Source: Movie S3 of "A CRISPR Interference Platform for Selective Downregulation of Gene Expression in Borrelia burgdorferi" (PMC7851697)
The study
The authors build a CRISPRi system for the Lyme disease spirochete B. burgdorferi, with IPTG-inducible dcas9 and a constitutively expressed guide RNA, and test it on four motility or cell-shape genes, including flaB, which encodes the flagellin of the periplasmic flagella.

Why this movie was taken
It belongs to a set comparing a no-guide control strain with a strain carrying a flaB guide RNA (CJW_Bb313), each without or with IPTG. This one is most likely CJW_Bb313 without IPTG; if the files are ordered differently, it could be the same strain after 2 days in 0.1 mM IPTG. Single panel, live bacteria in liquid, apparently darkfield shown inverted (cells dark on a light background), 40x objective, no fluorescent marker. 100 frames, about 0.2 s apart; the printed clock runs from 0 to 19.8, apparently seconds. Black scale bar, length not stated.

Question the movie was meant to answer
What shape do these cells have, and do they move, and if so how?

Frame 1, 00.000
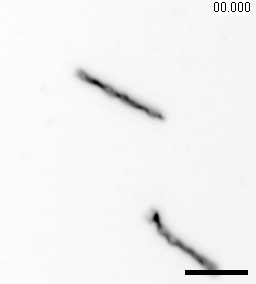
Two *Borrelia burgdorferi* cells lie in liquid, each a long, thin protoplasmic cylinder inside a loose outer membrane. From other work, motors near each pole drive bundles of periplasmic flagella, built mainly of FlaB, that wrap the cylinder beneath that membrane. The stiff filaments bend the flexible cell into a flat wave; their rotation sends the wave along the body and pushes the spirochete forward when the two ends' motors turn in opposite senses. Cells lacking FlaB become straight, non-motile rods, so shape and movement both report on the flagella. Here a guide RNA directs dCas9 to block *flaB* transcription once IPTG induces it; without IPTG, the flagella should largely persist unless dCas9 leaks.

Neither cell now shows a wide, regular wave. One has a nearly straight axis, with light and dark stretches and slightly uneven edges, while the other bends near one end, where its dense, dark tip may be folded or tilted along the viewing axis. This could mean flagellar loss, but a flat wave seen edge-on, or one blurred during exposure, would also look straight. The fine texture hints at residual undulation. One frame cannot show motility, so the test is whether waves travel along these bodies and whether the cells advance or reverse.

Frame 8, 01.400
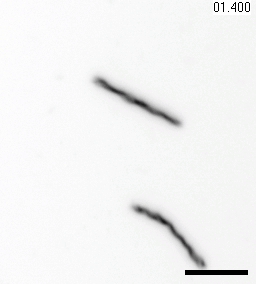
Both spirochetes are swimming, so their periplasmic flagella are probably assembled and turning. The straighter cell advances steadily along its long axis by about a fifth of its length in 1.4 s, while its neighbour travels roughly the opposite way, bent end leading. Opposed movement rules out shared fluid flow as the sole cause, and such directed steps are unlikely to be Brownian drift. The earlier possibility that straightness meant flagellar loss now looks unlikely.

The advancing cell's body alternates between a smooth rod and a braided outline, as expected if a fast wave and body rotation are blurred within each exposure. Sampling every 0.2 s is probably too slow to tell which way the wave runs. The neighbour's leading end bends to one side, then the other, foreshortens into a dense tip, and finally lies extended, suggesting that a flexible bent end is swept around as the cell rotates. Working motility fits uninduced *flaB* repression better than strong FlaB depletion.

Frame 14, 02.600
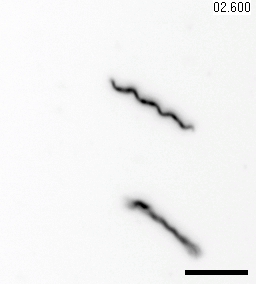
The straighter spirochete stops swimming and shows its flagellar shape. It keeps advancing until about 2.2 s, then its leading end barely moves while the smooth, braided body sharpens into a regular wave of about four periods. The motors have probably slowed or paused, so the wave no longer smears within one exposure; a change in the wave's orientation may add to this. This supports the earlier idea that the rod-like outline was blur hiding an undulating body. *Borrelia* elsewhere often pauses before reversing, but no reversal is visible yet.

Its neighbour keeps inching forward, bent end leading, by a little under a tenth of its length, about the same pace as before. That end folds, swings to the other side and returns within about a second, and the rest of the body tilts with it. This fits continued rotation of a bent cell, whose off-axis end probably wastes some thrust, although sparse sampling could hide faster turns. The retained wave strengthens the case for substantial FlaB in the straighter cell, as expected without IPTG.

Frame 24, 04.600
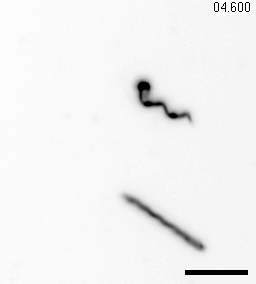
Both spirochetes now change shape while gaining little or no ground, which fits flexing: in *Borrelia*, motors at the two ends that turn in the same sense are thought to cancel each other's torque or twist the body, so the cell cannot swim (PMC7225975). In the wavy cell, one end kinks by 3.0 s, the body blurs into a braided rod near 3.6 s and creeps on by about a twentieth of its length, and the same end then folds sharply until the cell spans a little under three quarters of its former length. The dense knob there is probably a coiled or steeply tilted end, while the rest keeps large, sharp waves. The brief blur and small advance suggest renewed rotation rather than a lasting pause; no reversal follows.

The neighbour's first bend disappears by 3.0 s as its opposite end kinks, so the bend was not a permanent deformity, as my bent-cell explanation implied. By 4.0 s it is a straight, faintly textured rod that stays in place. Its wave could be blurred or edge-on, so straightness alone does not show FlaB loss. Rapid, reversible bending favours active flagella.

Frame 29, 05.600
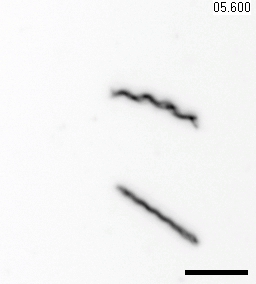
The folded spirochete straightens and restarts its wave, so the fold was a reversible flex. Until 5.0 s its unfolded part keeps sharp bends in nearly fixed positions, so the wave there has probably almost stopped, while the dense end opens into a loop with the tip hooked back. This supports a curled end. The tip then swings out past the knob by 5.2 s, and at 5.4 s the body is extended again with about four periods. By 5.6 s the outline is doubled, as if the wave or body roll has resumed within the exposure. A change in motor sense at one end, ending the opposition between the two ends, is a plausible cause, but the motors cannot be seen and no net swimming has followed yet.

Its neighbour, stationary before, now creeps along its own axis by about a tenth of its length, still straight and finely scalloped. The other cell shows no matching shift, which argues against shared flow. Slow, weak thrust is likely, though its wave remains unresolved.

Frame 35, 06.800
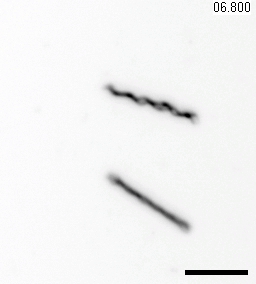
The wavy spirochete flexes again, which weakens my suggestion that its earlier straightening marked a lasting end to opposed motor activity. By 5.8 s, about a quarter of the way from one end, its body has a steep kink; at 6.0 s a dense knob sits over a small loop, and by 6.2 s the cell is extended. Torque from the flagella probably buckles the flexible cylinder locally, then relaxes or changes. Its wave afterwards differs from frame to frame and often looks braided, so rotation likely continues, yet the cell shifts only slightly: active flagella do not guarantee swimming.

Its straight neighbour keeps creeping steadily, mostly along its own axis, by about a seventh of its length with the same end leading. The wavy cell shifts a little the same way, so drift may contribute, but not enough to match it. Weak thrust from a wave too blurred or edge-on to resolve remains likely; partial FlaB loss in this cell cannot be excluded.

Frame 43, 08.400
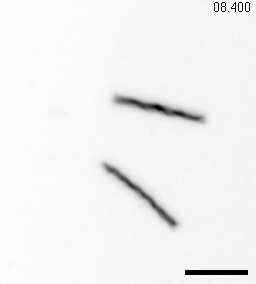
The wavy spirochete pauses, then restarts its wave and begins to swim, the clearest sign yet that its smooth outline comes from motion. Its body sharpens at 7.0 s and bows one way, then the other by 7.4 s, through bending or half a body roll. The bends are nearly unchanged at 7.6 s, so the flagellar motors have probably slowed or stalled; a whole number of cycles between frames could look similar. At 7.8 s the outline doubles, and by 8.2 s the body is an extended, almost featureless rod, as expected when a fast wave and roll smear within one exposure. From 7.8 s the cell also advances in every frame, gaining about a tenth of its length by 8.4 s, close to the pace of its first run.

Its neighbour keeps moving with the same end leading, by about a tenth of its length and roughly opposite to the wavy cell's shift, so shared drift cannot explain both. From 7.8 s it carries a gentle bow that changes side from one frame to the next, as a slightly curved body rolling about its long axis would. By 8.4 s shallow scallops show as well, which makes a blurred wave more likely, though reduced FlaB remains possible.

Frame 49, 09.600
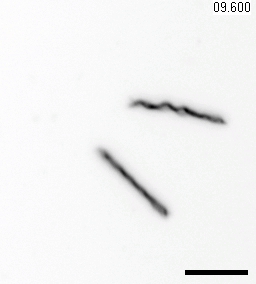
The wavy spirochete keeps swimming, so its restarted wave now produces steady thrust, probably because the motors at its two ends turn in opposite senses. It covers a little under a fifth of its length along its axis by 9.6 s, and until 9.4 s it keeps a braided, nearly straight outline, as expected if a fast wave and body roll blur within each exposure. At 9.6 s sharp, uneven bends appear in the trailing half while the leading half stays straighter, yet the cell advances as far in this frame as in the ones before. A sharper wave therefore need not mean lost thrust at that instant; the trailing motors may be slowing while the cell is still being driven, but one frame cannot show this.

Its neighbour advances the opposite way by about an eighth of its length, same end leading. Its gentle bow switches sides once more between 8.4 and 8.6 s, the body looks braided at 8.8 s, and by 9.0 s it is a smooth rod. Such fast changes suggest rolling or bending driven by active flagella, and make severe FlaB loss unlikely here too, though a partial reduction cannot be excluded.

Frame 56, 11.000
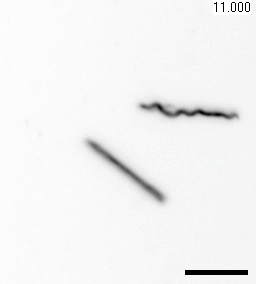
The wavy spirochete stalls, briefly swims on, then lapses into slow, uneven waving, with no reversal. Its advance fades at 9.8 s and stops by 10.0 s, while its body turns from doubled and looped to a nearly smooth rod. It gains most of its ground, about a tenth of its length in all, between 10.0 and 10.6 s, same end leading. The smooth outline at the moment it stands still shows that a blurred wave does not by itself guarantee thrust. By 10.8–11.0 s the whole cell has stopped again and irregular bends sharpen, largest in the trailing quarter. Slower or opposed motors, with torque distorting the trailing part, would explain this.

Its neighbour advances about an eighth of its length the opposite way, braided at 9.8 s and then an even, smooth rod. Its pace is uneven, quick at 9.8–10.0 s and slower from 10.2 to 10.6 s, with no matching change in outline. Progress in this form fits a wave blurred by continuous rotation, though partial FlaB loss remains possible. Both cells turn a few degrees in the same sense, so weak shared flow may contribute to their turning, but not to their opposite advances.

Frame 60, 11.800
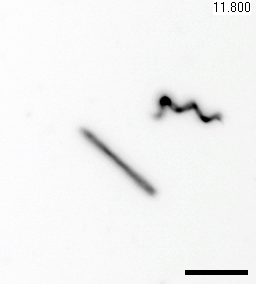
The wavy spirochete goes from slow waving into a strong flex, probably because the motors at its two ends now oppose each other and their torque buckles the body. Its outline is still doubled at 11.2 s, then sharpens. From 11.4 s the same bends persist and deepen, while both ends draw inward until the cell spans about 70% of its earlier length and its middle barely moves. Merely rolling a flat wave into view would enlarge the bends without shortening the cell this much, though tilt may contribute. The bend a quarter of the way from the trailing end becomes a dense knob, and the faint tail beyond it probably leaves the focal plane. This resembles the earlier folds that reversed.

Its neighbour advances another eighth of its length, same end leading. The stationary wavy cell rules out shared flow as the cause. The neighbour's rod-like body broadens toward its trailing end, as an unresolved wave sweeping wider there might, but tilt could look similar.

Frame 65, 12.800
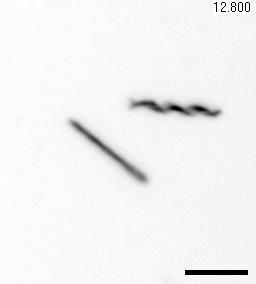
The wavy spirochete releases its flex and restarts its wave, so this fold, like the earlier ones, was reversible. At 12.0 s its middle keeps the bends of the fold, but the tail beyond the knob is smeared into two positions and the opposite tip looks forked, so movement resumes first at the ends. That is where the flagellar motors sit, and a change in motor sense there is a plausible trigger. By 12.2 s the knob is gone and the body is back to nearly full length, mostly because the formerly trailing end extends. Similar bends at 12.4 s suggest a slow wave; doubled outlines at 12.6–12.8 s suggest faster rotation or waving. In those two frames the whole cell, both tips together, moves toward the formerly trailing end by about a twentieth of its length, close to its earlier run pace. A reversal may be starting, although two steps are too few to be sure.

Its neighbour advances about a seventh of its length, same end leading. A brief notch near its broad trailing end at 12.6 s favours an unresolved wave over tilt alone. The wavy cell's shift is partly in the same direction, so drift may contribute, but the wavy cell stood still at 10.8–11.2 s while the neighbour swam.

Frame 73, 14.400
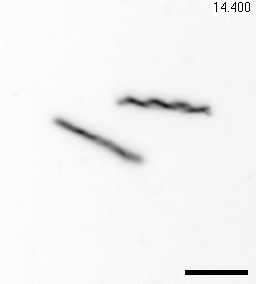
The straight spirochete now flexes at its trailing end, confirming that this smooth rod is flexible and very probably flagellated. Still straight at 13.0 s, it kinks about a third of the way from that end by 13.4 s and shows waves beyond the kink. The tip loops and smears at 13.6 s, is a dense knob at 13.8 s, and by 14.2 s the cell is a rod again, turned by about ten degrees. Forward progress stalls meanwhile, then resumes with the same end leading. A brief change of motor sense at the trailing end could explain both; the motors cannot be seen. Flexes may thus steer the cell, and severe FlaB loss becomes very unlikely.

The wavy cell is now clearly reversing: it moves about a tenth of its length farther toward its formerly trailing end, continuing the shift that followed its unfolding. It gains ground mainly while doubled or blurred, slows at 13.6 s and hardly moves until 14.0 s; its wave is sharp and nearly unchanged at 13.6–13.8 s, so the motors have probably slowed. The two cells' stalls overlap, but one coincidence cannot show that either affects the other. Both cells shift partly the same way, so drift may contribute.

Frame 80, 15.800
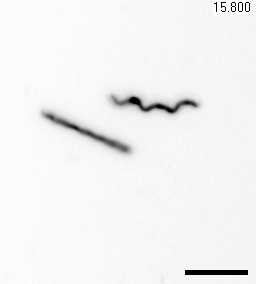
The wavy spirochete extends its reversal, then slips into another flex, probably because its two ends' motors stop working in opposite senses. It gains about a tenth of its length between 14.6 and 15.2 s, starting while blurred and braided, with its formerly trailing end now leading. From 15.2 s its centre hardly moves as the bends sharpen; the rear end looks looped or doubled at 15.6 s. By 15.8 s the ends have drawn together by about a tenth and a dense knob, probably a steep tilt or tight coil, sits a quarter to a third of the way from the leading end. Earlier knobs formed near the same place, so this cell may have a preferred buckling site, though the cause is unknown.

Its neighbour advances by about an eighth of its length, same end leading, but its pace varies: slow at 14.6–14.8 s, faster by 15.2–15.6 s, slow again at 15.8 s. It is faintly scalloped at 14.8 s, briefly dense at its leading tip at 15.2 s, and otherwise nearly smooth. It keeps moving while the wavy cell is stalled, so drift alone cannot carry it; flagellar thrust after its flex is likely.

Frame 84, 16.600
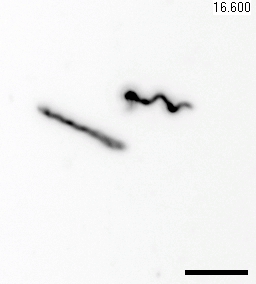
The wavy spirochete drives its flex into a tight fold, probably because opposed torque from its two ends' flagella keeps buckling the same weak or strongly stressed site. Its ends draw together until it spans about four fifths of its length at 15.8 s. The tip beyond the knob smears at 16.0 s, lies on the other side of the body axis by 16.2 s, and is tucked faintly against the knob by 16.6 s. The knob grows denser as body overlaps or tilts there, and the faint tip has probably left the focal plane. A second dense bend sharpens in the opposite half, yet the sequence of bends persists, so stress acts along the cell without a fast travelling wave. The cell again gains no clear ground.

Its neighbour advances with the same end leading by about a sixteenth of its length, only slightly slower than before. A small sideways slip accompanies it, as in most of its run, so drift may contribute a little. Its trailing end looks broader and partly doubled at 16.6 s, consistent with a wider wave or the start of another flex.

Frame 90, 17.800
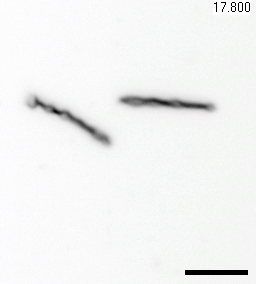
The wavy spirochete springs out of its fold and swims again, this time reversing. The fold persists at 16.8 s. At 17.0 s the faint tip smears between its tucked position and one beyond the knob, and by 17.2 s the cell is back to full length, braided and doubled. It then advances about a tenth of its length by 17.8 s, away from the knob end that led before the flex, returning to its original direction. This run, flex, then opposite run fits the motors at the two ends switching sense one after the other, though which switched first cannot be seen. The now trailing knob end is the widest part, but it was also slightly wider than the other tip while leading at 14.8–15.2 s, so the extra width may belong to that end rather than to trailing.

The neighbour advances about a seventh of its length the opposite way, ruling out shared drift. Its trailing end doubles at 16.8 s and narrows by 17.0 s, so the flex I suggested there did not develop. Instead its leading tip smears into a small loop by 17.2 s and its leading half looks braided at 17.4 s. The cell moves fastest at 17.4–17.6 s, so this distortion does not stop it.

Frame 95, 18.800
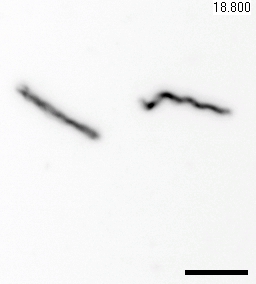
The wavy spirochete swims, then abruptly starts another flex, probably because its trailing motors slow or change sense so that the two ends no longer work together. It covers about a seventh of its length by 18.6 s as a doubled, straight-axis body. Within 0.2 s the leading end almost stops and sharp bends appear, largest in the trailing quarter, while the cell shortens by about 5%. So sudden a change again shows that the rod-like outline hides a wave. Dense bends lie about a tenth and a quarter of the way from the same end that folded before, so that whole end may buckle easily, rather than one fixed site.

Its neighbour swims roughly the opposite way by about an eighth of its length. Its leading tip is kinked or looped from 18.0 to 18.6 s, and its gentle bow changes side between frames until 18.2 s, as a rolling, slightly bent cell would. It keeps up its pace through 18.4 s despite the kinked tip, so local distortion need not stop a run. It slows at 18.6–18.8 s, just after its middle first looks doubled at 18.4 s, and by 18.8 s it is nearly smooth; a change in wave or motor activity may underlie this, but cannot be seen.

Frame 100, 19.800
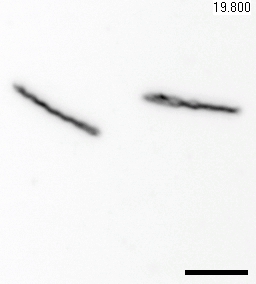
The wavy spirochete holds its flex for about half a second, then springs open and restarts its wave. By 19.0 s the tip bend is gone, while the bend a quarter of the way along becomes a dense knob. Bends stay almost fixed until 19.4 s with the cell about a tenth short, so the motors have probably stalled against each other. At 19.6 s the rear sweeps into a broad blur and the front pushes forward, mostly by extension; no reversal follows. The return of the knob to the quarter position favours a preferred buckling site, so my whole-end suggestion now looks weaker.

The neighbour's run nearly stalls. Its body gains only a little at the front as shallow scallops become clearer, supporting a wave previously hidden by blur.

Both cells therefore undulate, swim and flex reversibly. That fits largely intact flagella and uninduced *flaB* repression, though two cells cannot exclude partial FlaB loss or confirm the file's condition.

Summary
B. burgdorferi* swims with flagella enclosed in its periplasm. From other work, motors near each end rotate FlaB-based filaments against the flexible cell cylinder, sending a wave along it. Opposite motor senses are thought to drive swimming, while matching senses cancel torque or twist the cell (PMC7225975). Both cells here are active, though their motors cannot be seen. The wavier cell runs until about 2.2 s, then its hidden wave sharpens to about four periods as it stops. It flexes reversibly around 3–5 s, its axis turning by about 14°, and again near 6 s. It runs at 7.8–9.6 and 10.0–10.6 s, and folds at 11.4–12.0 s. It reverses between about 12.4 and 15.2 s, with a pause near 13.8 s, folds tightly until 17.0 s, then resumes its original direction and flexes again at 18.8–19.4 s. Its neighbour bends early, straightens by 4.0 s, then travels with one end leading at a varying pace, ending about one and a half body lengths from there. It stalls during one flex (13.4–14.0 s) and nearly stalls again at the end.

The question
The cells are long, flexible and wavy, and both swim, so the movie answers the question clearly for motility and partly for shape. The wave is plain in the wavier cell at 2.6, 5.6, 11.0 and 15.8 s; when it swims, blur usually makes it look like a braided rod. Its neighbour looks nearly straight at 5.6 and 11.0 s, but its flex near 13.4 s, scallops at 19.8 s and a bow that changes side between frames (7.8–8.6 and 17.8–18.2 s) suggest a rolling body with an unresolved wave. Opposed travel excludes shared flow as the sole cause. Wave direction and rotation rate remain unresolved at 0.2 s sampling. In the set's first movie, probably the no-guide control, a cell likewise alternates between sharp wave and blurred rod, swims and reverses. Working motility fits uninduced CJW_Bb313, but two cells cannot establish the condition or exclude partial FlaB loss.

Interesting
First, the wavier cell repeatedly folds about a fifth to a third of the way from the same end (3.0–5.0, 5.8–6.0, 11.8, 15.8–16.8 and 19.0–19.4 s), whether that end trails or leads. A mechanically weak zone there could explain this, or a difference between the two flagellar bundles. I am moderately sure of the site and unsure of the cause. Cryo-electron tomography and cell-wall labelling, matched to fold positions in many cells, would test it.

Second, the neighbour never visibly reverses while the wavier cell flexes often. *cheA* mutants swim without reversing (PMC7225975), so the contrast could reflect different motor switching, uneven FlaB, perhaps from leaky dCas9, or just chance over 20 s. The contrast is clear, its meaning uncertain. Longer tracking, single-cell FlaB measurement, and no-guide and chemotaxis-mutant controls would help.

Third, blur and thrust do not always go together. The wavier cell still advances as bends sharpen at 9.6 s, then stands still as a smooth rod at 10.0 s. Wave speed, body roll and the balance between the two ends may vary separately; my confidence is low to moderate. The broad end seen in its last run is no sure sign of a wider rear wave, because the same end was also slightly wider while leading at 14.8–15.2 s. Imaging at hundreds of frames per second, across reversals and at several focal depths, would separate these.

